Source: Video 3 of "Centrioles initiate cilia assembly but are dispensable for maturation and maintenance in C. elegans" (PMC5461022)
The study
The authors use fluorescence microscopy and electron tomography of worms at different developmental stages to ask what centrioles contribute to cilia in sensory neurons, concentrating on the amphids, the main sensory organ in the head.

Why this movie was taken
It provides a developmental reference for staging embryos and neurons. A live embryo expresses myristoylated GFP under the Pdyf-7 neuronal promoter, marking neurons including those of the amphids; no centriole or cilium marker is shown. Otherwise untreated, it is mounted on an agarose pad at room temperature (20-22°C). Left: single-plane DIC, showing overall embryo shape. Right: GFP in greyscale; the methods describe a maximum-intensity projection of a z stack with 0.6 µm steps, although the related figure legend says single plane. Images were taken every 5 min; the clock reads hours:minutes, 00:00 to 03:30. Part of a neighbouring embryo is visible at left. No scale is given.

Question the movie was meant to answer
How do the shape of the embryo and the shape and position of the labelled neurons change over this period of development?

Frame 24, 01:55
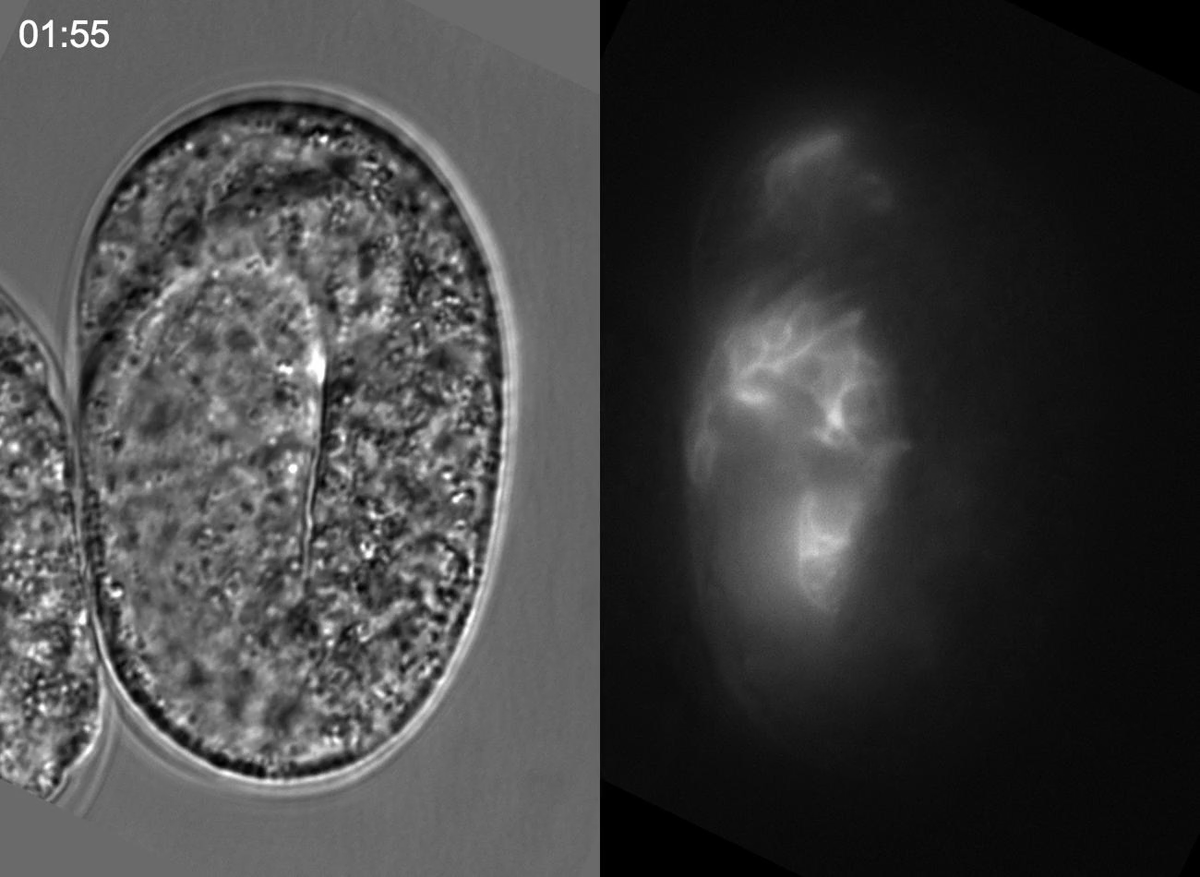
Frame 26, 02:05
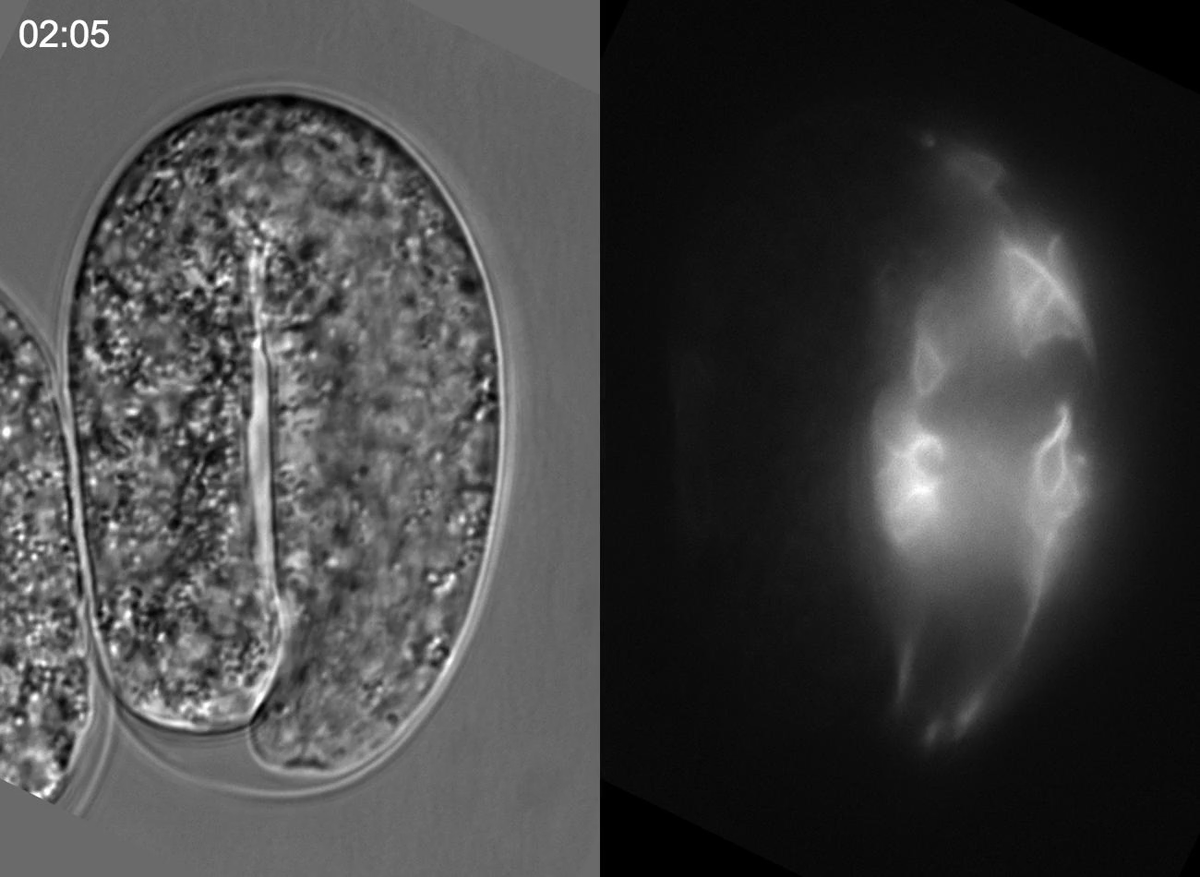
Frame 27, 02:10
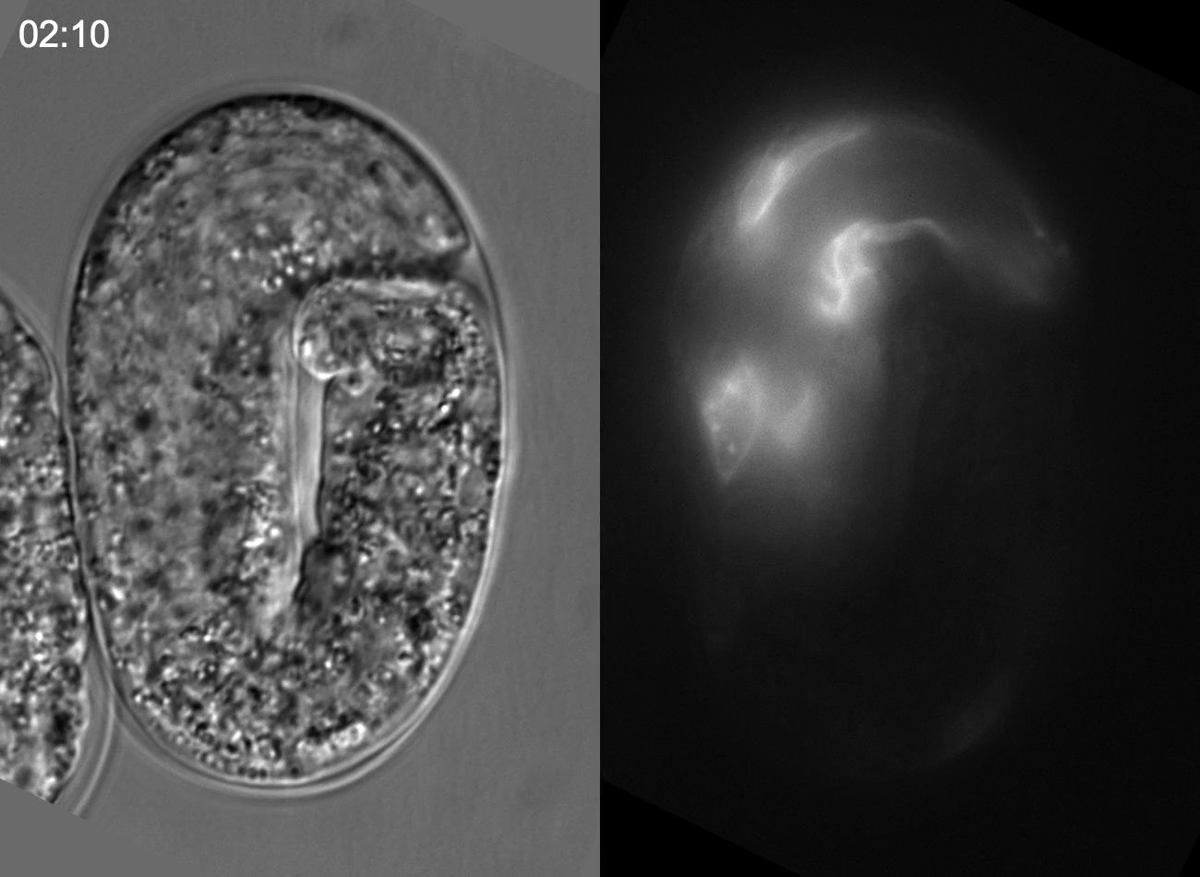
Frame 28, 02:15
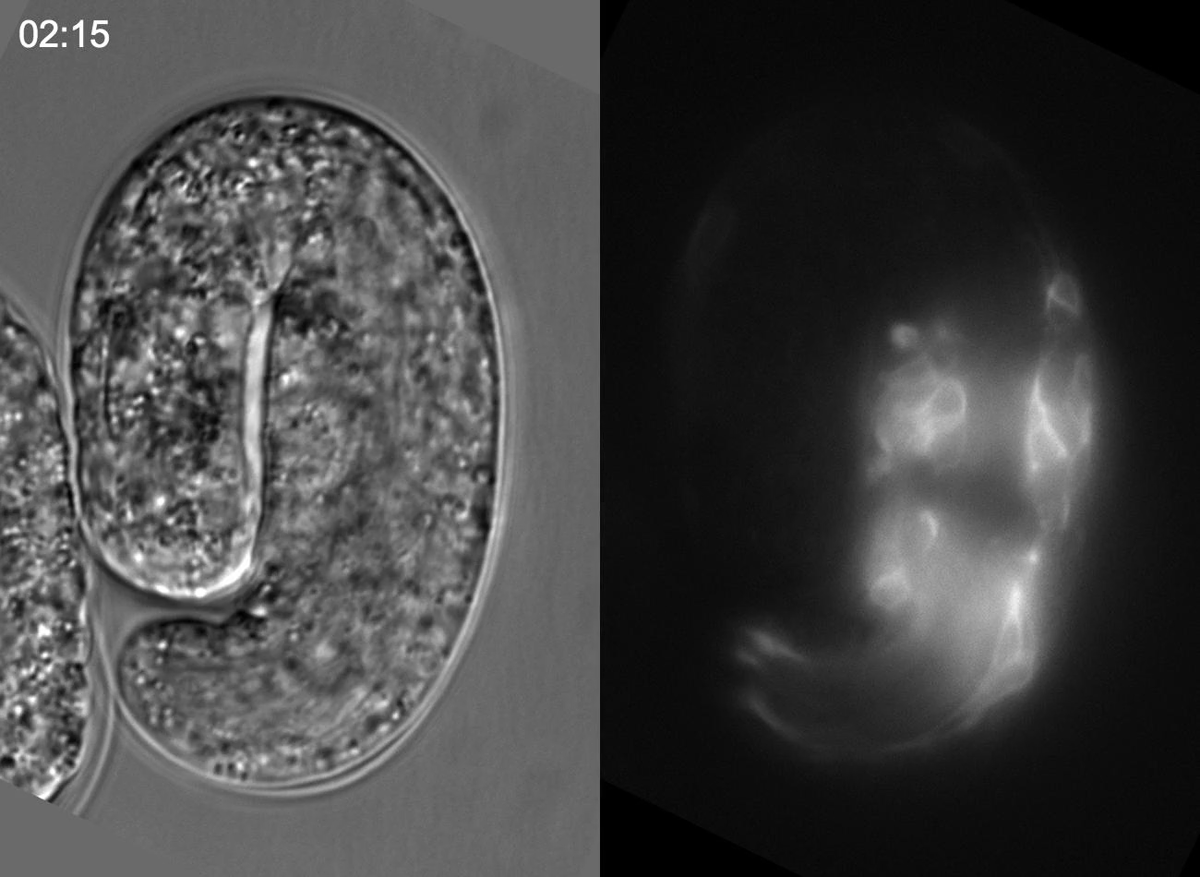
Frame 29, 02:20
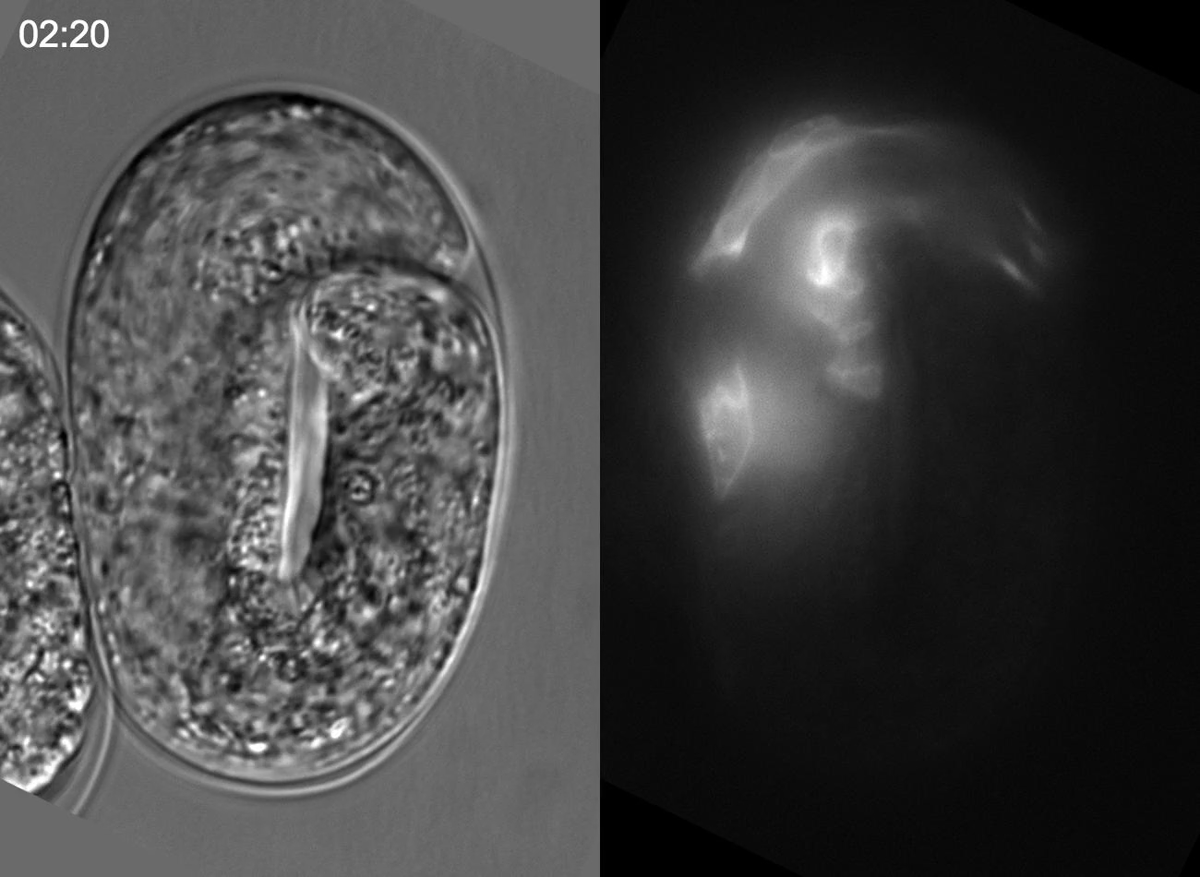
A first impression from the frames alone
Front neuron groups stay paired when the body rolls, while rear groups switch between one mass and two, suggesting two different symmetries. Seen: the rear neurons are one main mass at 01:55-02:00 and 03:00-03:15, but left/right-like pairs at 02:15, 02:40-02:45, 03:20 and 03:30. The front groups occupy both flanks in nearly all of these views, with diffuse glow between them. Known: amphids are a two-fold (left/right) lateral pair with cell bodies mostly behind the nerve ring, whereas other ciliated head neurons (inner labial, outer labial, cephalic) sit in four- or six-fold arrays, many in front of it. Inference: the rear mass splits when the body rolls by something like a quarter turn, as a two-fold set would, while the front set looks similar from every side. If so, the conspicuous dendrites leaving the front groups are largely not amphid dendrites, and staging amphids from them would mislead.

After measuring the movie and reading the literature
Amphid marker also lights other head neurons
In one moving worm embryo the glowing nerve cells nearest the nose lie on both edges of the head in 14 of 16 views while those further back usually look like one clump and split in two in only 4, which fits the already published fact that this marker lights up most kinds of sensory neuron, not only the amphids.

Untested first: this movie cannot give a roll angle, a count of groups around the head axis, or a cell identity. The two-fold versus four- or six-fold claim therefore remains an inference.

The amphids are a left-right pair of sense organs, whereas cephalic and labial organs repeat four or six times around the mouth. The first reader proposed that a rolling embryo reveals this: front neuron groups always on both flanks, rear groups alternating between one mass and two.

What is seen, in one embryo: front groups form two peaks in 14 of 16 scored frames (13-14 over nine analysis settings), failing in frames 28 and 30. In frames 24, 25, 34 and 36 front cells also reach across the midline, as a shell would. The rear splits in 4 of 16 frames (28, 34, 41, 43), deeply only in 28. These four split at every setting; with the least smoothing up to 7 do. The cited pair at 02:40 is marginal, and several other rear masses are lopsided. The contrast is real, but weaker than 'one mass or two'.

Focus matters. Rear cells are sharper when split (0.0337 versus 0.0280, p=0.001), whereas front sharpness in the same frames does not differ (p=0.60). A whole-frame focus change is thus unlikely, but roll and tilt both remain. Against roll, frames 40, 41 and 42 switch one-two-one at nearly constant posture, and Fig 2A shows three rear clusters at two-fold. The paper contradicts itself on single plane versus projection, and its Fig 2A panels show different in-focus cells from the movie at 50, 75 and 155 min. A section through any shell yields two flanks, so flanks alone cannot count symmetry.

The broader point is already in print. The dyf-7 promoter is active in most differentiated sensory neurons, and IL2 labial neurons need DYF-7. The source writes both 'anterior neurons including the amphids' and 'panneuronal promoter', while its legends say 'amphid neurons'. The labels are narrower than the marker.

That front dendrites are largely not amphid follows from known anatomy only; processes crossing the gap mean amphid dendrites could share those bundles. That amphid staging is misled is not shown: stages are defined by body shape, and centriole counts come from fixed embryos boxed at single tip clusters (Figs 2C/D, S2C-E). The five other movies are tomograms, so nothing could be repeated. A z stack with amphid and labial reporters would decide it. This is a labelling caveat, not a new finding.

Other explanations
(1) Depth sampling without a quarter-turn roll: the head shifts or tilts in z and different rear cells come into focus. For: Fig 2 and Video 3 legends say single plane, Methods say projection; figure panels at 50, 75 and 155 min show different in-focus cells from movie frames 11, 16 and 32; 40-42 switch at similar posture; rear sharpness tracks pairing. Against: front focus does not change with it (p=0.60), so a simple whole-head shift is not enough; tilt remains possible. About 0.35 as main cause. (2) Bending or foreshortening merges or skews groups (frames 27, 28, 30, 35, 36): seen in single frames; about 0.1 as main cause. (3) Front groups are mainly amphid cells, as the source labels may suggest. For: Fig 2A asterisk is beside the front group at two-fold. Against: at three-fold the asterisk is on the rear side of the gap, and promoter breadth. About 0.15, independent of 1-2. (4) Saturation merging peaks: rejected, too few saturated pixels.

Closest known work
Nearest: PMC11238089 (opened), which says the dyf-7 promoter is active in most differentiated sensory neurons including the amphid in embryos, citing Heiman & Shaham 2009. Same: promoter breadth. Differs: no roll or front/rear comparison. PMC7900421 (opened): amphids bilateral, cephalic four-fold, labial six-fold, amphid organs assembled posterior to the others; same symmetry scheme, seen with PAR-6 pores, not cell bodies with this reporter. PMC8544517 (opened): six IL2 neurons need DYF-7; DYF-7 acts outside amphids. PMC8221789 (opened): dyf-7 promoter used as neuron-specific. PMC6400498 (opened) and PMC5392363 (opened): amphid dendrite extension and embryonic centriole remodelling; nothing on this point in the passages read. PMC2673108 (origin of the array) is not in the open collection, not read. Left as new: only the 14/16 versus 4/16 view count in one embryo, which is a consequence of known anatomy if the reading is right.

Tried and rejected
DIC gave no roll angle. High-pass images show some processes crossing the gap along the flank (frames 28, 41), so dendrite bundles leaving the front could contain amphid dendrites; assignment failed. Saturation rejected as cause. Whole-frame focus rejected as cause by the front control, tilt not rejected. Frames 14-20, before rolling, show both front and rear varying between adjacent time points, which counts against reading every change as roll. Figure-to-movie comparison was by eye. Searches found no paper on this reporter's two-zone symmetry.

